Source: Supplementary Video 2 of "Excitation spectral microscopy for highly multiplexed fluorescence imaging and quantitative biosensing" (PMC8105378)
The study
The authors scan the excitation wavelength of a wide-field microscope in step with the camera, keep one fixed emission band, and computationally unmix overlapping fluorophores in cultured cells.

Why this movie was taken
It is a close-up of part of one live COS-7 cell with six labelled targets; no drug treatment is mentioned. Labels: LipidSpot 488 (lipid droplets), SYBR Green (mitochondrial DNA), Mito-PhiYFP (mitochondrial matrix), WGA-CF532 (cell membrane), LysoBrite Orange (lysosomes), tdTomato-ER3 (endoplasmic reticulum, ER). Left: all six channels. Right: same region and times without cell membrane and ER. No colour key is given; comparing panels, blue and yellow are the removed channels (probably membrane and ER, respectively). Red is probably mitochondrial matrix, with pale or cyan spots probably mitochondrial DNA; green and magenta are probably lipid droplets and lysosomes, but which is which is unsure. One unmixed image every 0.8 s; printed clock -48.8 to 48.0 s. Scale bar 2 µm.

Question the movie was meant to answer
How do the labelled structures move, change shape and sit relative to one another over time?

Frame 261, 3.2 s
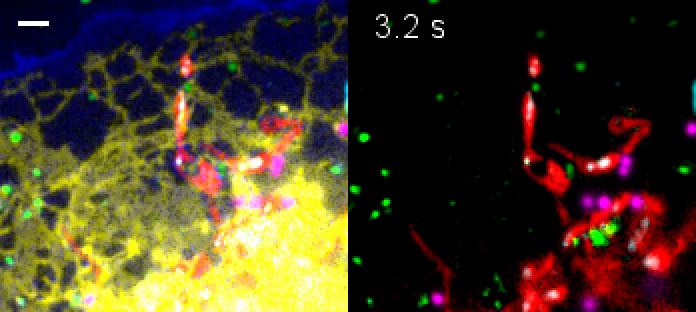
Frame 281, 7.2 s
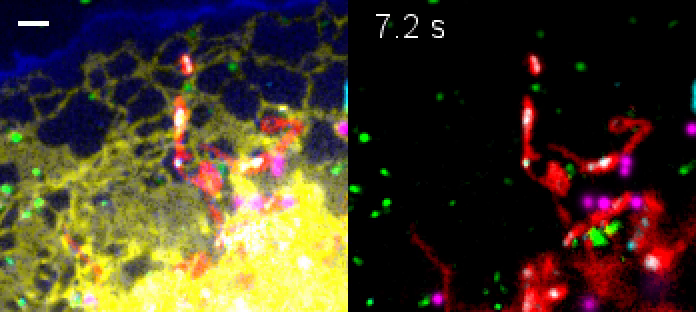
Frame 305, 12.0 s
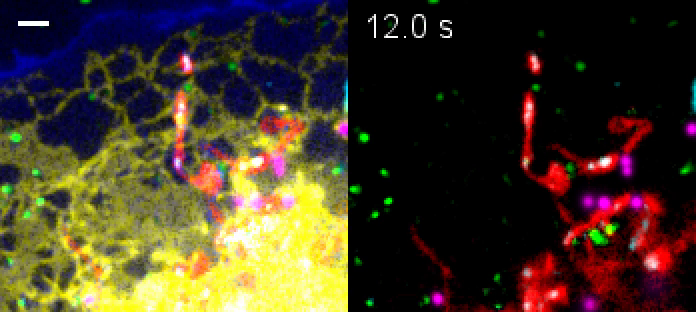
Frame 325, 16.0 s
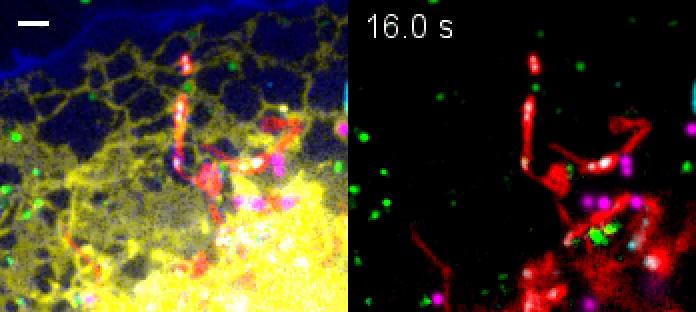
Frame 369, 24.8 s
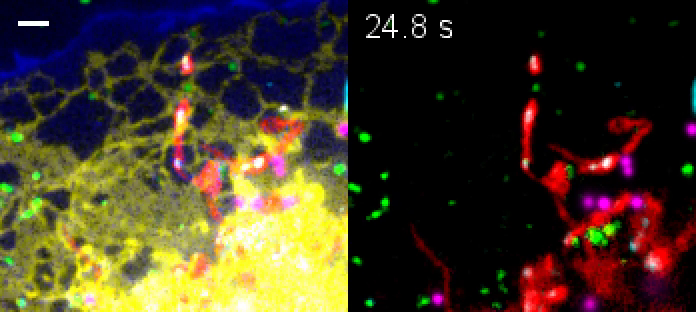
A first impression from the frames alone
Mitochondrial matrix separates at a site already marked by a probable lysosome and ER. Seen: the outer part slides inward, faint matrix signal in the interruption disappears near 2.4 s, and both ends recoil. The gap then stays open to the end, with the same probable lysosome in it throughout. Established: ER and lysosomes can mark mitochondrial division sites, and tension can drive fission. Inference: the bridge was thin long before it failed, and the inward slide followed by sudden recoil suggests that movement of one daughter, not slow constriction alone, triggered the separation. The marker was already there more than 50 s earlier.

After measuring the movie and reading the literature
Mitochondrion splits where a lysosome already sits
In one cell, one mitochondrion already pinched at a spot holding a lysosome and ER loses its last visible thread of matrix and its two parts draw apart, an event the paper itself reports as fission; the idea that one part's inward slide broke the thread is not supported.

What could not be tested comes first. There is no outer-membrane, Drp1 or force label, and no second event was measured. This is one fission-like event in one cell, and its cause is untested.

Near the outer end of a long mitochondrion a thin stretch carries a green spot, which the paper's colour key identifies as a lysosome. ER signal rings it throughout, at the 98th percentile of other peripheral positions.

The observation holds. For about 50 s a faint, flickering matrix signal crosses the stretch. Its minimum is brighter than blur from the two ends in 33 of 63 early time points, and in 0 of 17 after the break. The other 30 do not beat blur, and 11 are almost empty. Yet no empty run lasts beyond two points before, while 58 of 58 points after 2 s are empty. The difference remains at matched gap widths: 5/6 before against 0/9 after, and 16/19 against 0/10.

From about -14 s the outer part slides inward by about 0.36 µm, narrowing the gap to about 0.4 µm. It turns at -0.8 to 0.0 s at every threshold tried, then its lower edge travels 0.34 to 0.48 µm outward in 4 s, its largest 4 s move in the movie. The inner tip withdraws later and is back by 9.6 s; it had moved as far the other way just before, so its recoil is not special. The lysosome stays put to about 0.02 µm, like a control lysosome, which rules out drift.

The interpretation holds in part. A long-lived thin stretch with the markers already there is seen. The inward slide as trigger is not supported: it brings the parts together, and the bridge brightens during it. Fading begins in the same 0.8 s step as the reversal, so I withdraw my earlier claim that reversal came first. A similar brightening near -22 s ended without a split. A remaining membrane tubule is possible.

The eight excitation colours are taken in turn, so a pixel occupied for part of a cycle can be given the wrong dye. The cyan flash in the neck at 1.6 s is not safe evidence of DNA there.

The paper reports this event in its text, Fig. 2d and this video; the supplement adds nothing on it. The nearest other paper opened found ER at 73/73 and lysosomes at 43/73 divisions. What is left as new is the time course of one event. Interest is low.

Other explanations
1) Two mitochondria from the start, or earlier fission with re-contact. For: 11/63 early minima near zero, 30/63 within blur. Against: no such run lasts over 2 points before, versus 58/58 after; width-matched counts. About 7%.
2) Matrix withdrawn, membrane tubule remains. For: matrix label only; a faint matrix stub stays at the outer tip while the body slides in; matrix-excluded tubules are known. Against: the ends stay apart for 45 s. About 15% (may overlap with later fission); not testable here.
3) Inward slide triggered the break (first reader). Against: it shortens the gap, so should slacken the neck; the bridge brightens during it and fades only after reversal starts; a similar bridge rise near -22 s did not end in a split. About 10%.
4) Outward pull completed the split. For: reversal and fading coincide. Against: order unresolved, no force measured. About 25%.
5) Drift or focus artefact. Against: two lysosomes steady to about 0.02 µm. Under 3%.
6) Sequential-excitation unmixing error. Dyes are excited in turn over 0.8 s; a rough simulation turns part-cycle matrix dye into 0.63 DNA. It could explain the cyan flash in the neck at 1.6 s, not the lasting gap. Excitation order in this run is assumed.

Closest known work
PMC8105378 (opened): the same event, reported without a time course. PMC8429648 (opened), nearest other paper: ER at 73/73 and lysosomes at 43/73 divisions in HeLa; ER came first in ~91% of the lysosome events, and lysosomes mostly after Drp1. Same: ER plus lysosome at the division site. Differs: here both are present from the first frame, so order cannot be judged. PMC10998583 (opened): tensile force drives 'tail-autotomy' fission with ER wrapping and Drp1/MFF; a slide then reversal was not found in the passages read. PMC5679753 (opened): external force causes Drp1-dependent fission. PMC3654481 (opened): yeast ER-linked constrictions resolve into two tips in 15-60 s. PMC9314359 (found, not opened): induced lysosome contacts cause fission. Left as new: only the time course of this one event (slide, reversal, flickering bridge).

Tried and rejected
My earlier claim that reversal precedes bridge loss by 1-2 time points is withdrawn: fading starts in the same step. First blur model had wrong coordinates and was redone. DNA and matrix totals fluctuate too much, with saturation, to test transfer. A movie-wide test for motion-made false DNA signal was uninformative: cyan excess in 0.08% of vacated, 0.09% of entered, 0.05% of still pixels. Searches for recoil and membrane tension found no closer case.

